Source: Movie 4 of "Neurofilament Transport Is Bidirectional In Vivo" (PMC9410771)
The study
The authors light up neurofilaments in short stretches of myelinated axons in nerves dissected from hThy1-paGFP-NFM mice, then film the fluorescence to study how these polymers are transported at different ages and nerve locations.

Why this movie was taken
It is the 2-week-old example in the age series, from a male tibial nerve (the age comes from the caption and file order; no label in the frames confirms it). The excised, desheathed nerve is kept in flowing oxygenated saline at 37°C. Neurons express neurofilament protein M tagged with photoactivatable GFP; violet light switched it on in a 40 µm long segment of each axon. Bright signal (greyscale) is activated neurofilament protein; single filaments cannot be resolved. Single-panel spinning disk confocal view, several axons running horizontally; proximal (cell body side) is left, distal is right. Clock in minutes:seconds; zero is 1 min after activation. One frame every 30 s for 30 min. Some photobleaching is expected. No scale bar.

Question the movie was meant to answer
What happens to the activated fluorescence over time, within the segment and at its two ends?

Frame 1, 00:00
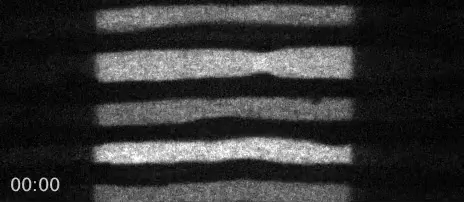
These are myelinated axons of a young mouse tibial nerve, each packed with neurofilaments: long, 10 nm-wide polymers that incorporate the tagged NFM and help set axon calibre. The dark gaps between axons hold myelin and other unlabelled tissue. Neurofilaments are made in the cell body, and in other work they are moved along microtubules by kinesin and dynein in short, fast runs in both directions, separated by long pauses, so the net anterograde drift is slow. Because each axon is already full of unactivated filaments, lighting one stretch tags a cohort whose departures can be followed. Loss from the segment, beyond bleaching, would report filaments leaving, and signal in the flanks would show which way they went.

One minute after activation, the cohort is still essentially where it was made. Five axons (one partly in view) carry NFM signal that fills their width and ends abruptly at both borders, with only faint haze beyond. Freely diffusing protein would already have blurred those edges, so most tagged NFM is probably in polymer. Brightness differs between axons, probably through expression or focal depth. One axon narrows locally and is slightly brighter there, suggesting filaments packed more tightly through a constriction, perhaps a Schmidt-Lanterman cleft.

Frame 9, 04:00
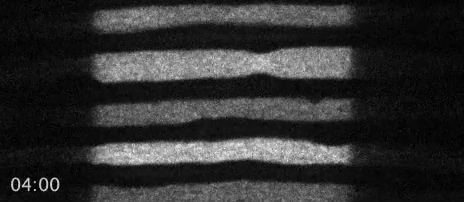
The first filaments are probably leaving the activated cohort at both ends, while most stay in place. Over these four minutes the once-abrupt borders soften in the better-lit axons, and a faint skirt of NFM signal appears just outside them on both the proximal and distal sides. This gradual blurring fits filaments starting their runs at different times, a few at any moment, with the rest paused. Signal on both sides suggests that some move retrogradely as well as anterogradely, but it is too weak to tell which direction dominates.

Within the segment, the axons dim slightly along their whole length, without a hollow opening up or the block shifting distally. Departures and bleaching could both contribute. A brighter patch near the proximal end of the brightest axon evens out, perhaps because filaments are mixing locally. The constriction holds its position and shape, so it belongs to the axon rather than to a travelling clump of filaments.

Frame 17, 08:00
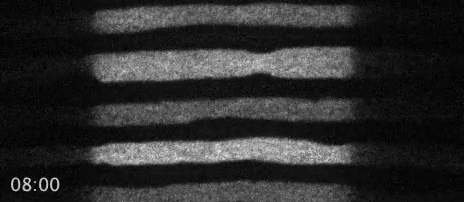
The activated cohort keeps leaking slowly from both ends, with most of its filaments probably still paused or making only short moves inside the segment. The borders soften further, most clearly on the distal side, where a narrow dim fringe of NFM now extends past the original edge in several axons. Beyond it, the two better-lit axons carry a weak haze into both flanks. The change is gradual, with no burst and no bright packet moving outward, as expected if filaments start and stop independently and the few that leave spread thinly among unlit ones. A freely diffusing pool would probably have dispersed earlier, so it explains this continued softening less well.

Inside the segment, the axons dim modestly along their length while the block stays in place, so the cohort is not sliding distally as a unit. Bleaching could account for much of this dimming. The distal fringe hints at anterograde bias, but the flanks remain too faint to establish it.

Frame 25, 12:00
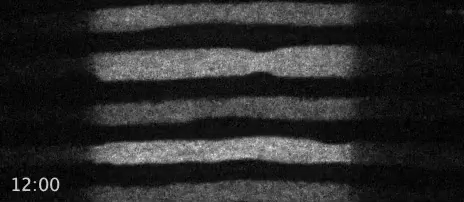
The activated neurofilament cohort keeps leaking from both ends, and the balance begins to favour the distal side. In all four fully visible axons the NFM signal just beyond the distal border is now above its starting level despite bleaching, whereas the proximal flank has gained less, and in two axons nothing. This fits filaments leaving both ways with a small anterograde excess. The brightest axon leaks almost equally at both ends, and its proximal border softens into a taper between about 09:30 and 11:00. Thin streaks also appear more than 10 µm beyond the distal border, in the dimmest axon at 11:30 and in another dim axon at 12:00. Each lasts a single frame, so they may be filaments or small bundles caught in passing, but their paths are not seen.

Axon width and the constriction hold while the segments dim a little more, so departing filaments are probably replaced by untagged ones, and bleaching still contributes. The block stays in place, as expected for slow transport: in adult mouse tibial nerve the net rate has been estimated at 0.06 mm per day (PMC10035772), under 0.2 µm in four minutes. A younger nerve may differ.

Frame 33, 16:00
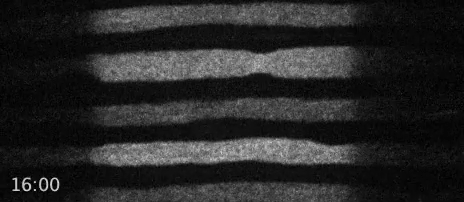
A filament or small bundle has probably travelled far out of the activated cohort and paused. A thin streak about 4 µm long appears at 14:30 in the distal flank of the dimmest axon, some 13-17 µm beyond the border, and then barely moves through 16:00. Its sudden arrival, followed by rest, fits a fast run ending in a pause, and its distal position fits anterograde travel. The run itself falls between frames, so a focus change or a different origin cannot be excluded.

The bulk of the cohort stays where it was lit, as expected if most filaments are paused at any moment. NFM signal falls slightly along each segment with no sudden loss, but no longer evenly: in four of the five axons the proximal stretch has faded more than the middle since the start, while the distal stretch has kept up with the middle or nearly so. Uniform bleaching would not make that gradient, whereas a small net anterograde flow would, as unlit filaments enter from the proximal side. The flanks of the brightest axon still gain on both sides, so retrograde departures probably continue too. Axon calibre and the constriction hold steady, giving no sign that the excised axons are swelling or collapsing.

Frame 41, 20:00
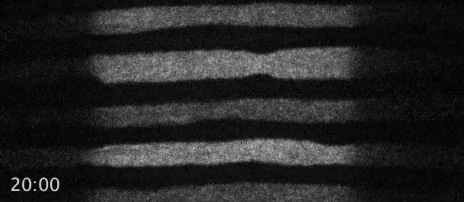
Tagged filaments keep leaving the cohort, and the imbalance between its two ends grows. In the brightest axon the proximal haze starts to fade while the distal haze strengthens, and its proximal border becomes more tapered after about 17:30. In four of the five axons the proximal stretch of the segment keeps losing signal relative to the middle, with no matching loss at the distal end. A modest net anterograde flow would produce this, with unlit filaments entering proximally as tagged ones leave distally. Tilt or uneven focus could add to it in a single axon, but is less likely to act alike in several.

The thin streak in the dimmest axon's distal flank stays nearly still until 18:30 and is gone by 19:00. It has rested for about four minutes, close to the average short pause of 4.2 min inferred for filaments on microtubule tracks in adult nerve (PMC10035772), before moving on or leaving the focal plane.

The block itself has not shifted. At the 0.06 mm per day estimated for adult tibial nerve, average drift after 20 minutes would be under 1 µm, so stationary borders do not argue against net transport. Bleaching still obscures how much of the dimming is departure.

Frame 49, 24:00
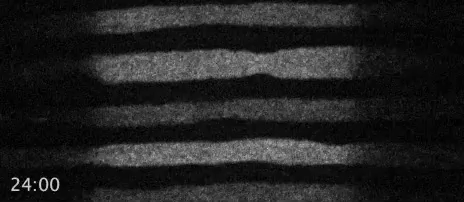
The activated cohort continues its slow, stochastic dispersal, with most tagged filaments still inside the segment after 24 minutes. NFM signal falls slightly in every axon, while the block, axon calibre and constriction stay in place. Weak haze remains in both flanks of the brightest axon, and its proximal taper has persisted through this interval. A passing focus change now explains that taper less well, though a tilted axon still could; filament loss across that border remains possible.

One small detail is new. In the dimmest fully visible axon, a faint streak a few micrometres long lies in the proximal flank during the last half minute or so, barely moving. It could be a filament or small cluster that travelled retrogradely and paused, but it is close to the noise, and single filaments are not resolved here. It therefore hints at retrograde movement without showing net direction, and bleaching still confounds the dimming.

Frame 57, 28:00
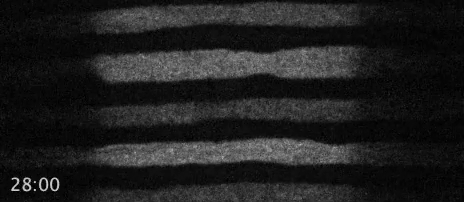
The activated cohort disperses a little further, with no change of pace, and the distal flanks still hold the larger share of what has left. In the brightest axon the near distal haze is clearly stronger than at the start, while the proximal haze has fallen back towards its starting level as bleaching continues. In two other axons the proximal flank is now dimmer than when filming began but the distal flank is still brighter. Filaments may still leave both ways, with an anterograde excess.

The brightest axon's haze runs to both edges of the view, about 15 µm proximally and 17-18 µm distally, taking the segment as 40 µm. At the very edges it was already present at the start and has changed little since, so most of it there may be stray activation or background rather than transported filaments.

The faint streak in the dimmest axon's proximal flank is last seen at 25:00, when two short streaks also flash up for one frame in another axon's proximal flank. A rest of about a minute and a half followed by disappearance is compatible with a filament that paused and moved on, so retrograde travel remains possible, though loss of focus would look the same.

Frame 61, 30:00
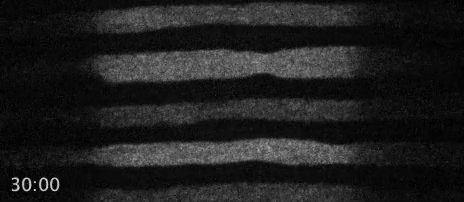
The activated cohort ends the movie much as it was two minutes earlier. Any further fall in NFM signal is small, and axon calibre and the constriction hold, so this interval shows no late surge of transport and no collapse of the excised axons. The borders lie a few tenths of a micrometre distal of where they began, but the constriction has moved about as far, so most of this is a shift of the tissue rather than of the cohort.

Over the full half hour the middle of each segment falls to roughly 40-60% of its starting signal, both ends soften, and haze collects outside them, more on the distal side in all four fully visible axons. Within the segment, the proximal stretch fades more than the distal one. The block does not travel, which is no surprise: 0.06 mm per day, the estimate for adult tibial nerve, would carry the average filament only about 1.2 µm. The pattern fits filaments that are mostly paused at any moment and leave in both directions with a modest anterograde bias, probably exchanging with unlit filaments so that calibre is preserved. How much was lost, and how fast the net flow runs, would need bleaching-corrected measurements in the segment and both flanks.

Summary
Neurofilaments are long polymers that pack myelinated axons and help set their calibre. In other work, motors move them along microtubules in brief runs in both directions, separated by long pauses. Here, activated NFM tags a 40 µm cohort in five axons of a nerve from a 2-week-old mouse. At 00:00 the cohort fills each axon and ends abruptly, so most tagged protein is probably in polymer. By 04:00-08:00 both ends soften and weak haze gathers in the flanks. From 12:00 the distal flanks gain more than the proximal ones, and the proximal stretch of most segments fades faster than the distal stretch. A thin streak rests 13-17 µm beyond one distal border from 14:30 to 18:30, and a shorter one rests beyond the same axon's proximal border from 23:30 to 25:00. By 30:00 the middle of each segment keeps roughly 40-60% of its signal. Calibre stays nearly constant, so departing filaments are probably replaced by unlit ones. Filaments that are mostly paused at any moment, leaving both ways with a modest anterograde bias, fit best. Long pauses need not mean a fixed population: in adult tibial nerve over 80% of tagged filaments left a 5 µm window within 3 h (PMC10035772).

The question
Activated fluorescence declines gradually within the segment (00:00 against 16:00 and 30:00), without a central gap or a travelling block. Both ends blur, visibly by 08:00. Signal just beyond the distal border rises above its starting level in all four fully visible axons despite bleaching; the proximal flank rises clearly in only two and later falls back. Together with the proximal fading, this supports departure in both directions with a net anterograde bias. Two limits come from the study's movie of an 8-week-old nerve with glycolysis inhibited. Its mid-segments fade to about 55%, so bleaching probably explains much of the dimming here; and its ends also blur, so blurring alone does not prove motor-driven transport. Its two flanks show no consistent favourite, unlike this nerve's. Net speed remains unresolved, and one movie cannot show an effect of age.

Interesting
1. The constriction is about 16% brighter than its surroundings at 00:00 and still about 8% brighter at 30:00. Filaments packed there may exchange or pass through somewhat faster. Confidence is low, since focus could change too. Test: bleaching-corrected decay inside and outside constrictions, with a cleft or node marker.

2. In the widest axon, one corner of the proximal border is visibly rounded by 10:00-12:00 and mostly gone by 30:00. The haze beyond it is narrower than the segment and lies along the opposite side, so the axon probably narrows or leaves the focal plane there, and the corner may report shape as much as transport. Its distal border moves only as far as the constriction does, so it shows no true extension. Test: z-stacks and edge profiles across many axons.

3. The streaks in the dimmest axon's two flanks appear suddenly, rest for about 4 and 1.5 minutes, and vanish, while other streaks last a single frame (11:30, 12:00, 25:00). They may be filaments or small bundles caught between runs. Confidence is moderate that the two resting streaks are real objects, low for their origin, because no path is visible. Test: faster, more sensitive imaging with kymographs of sparsely activated axons.

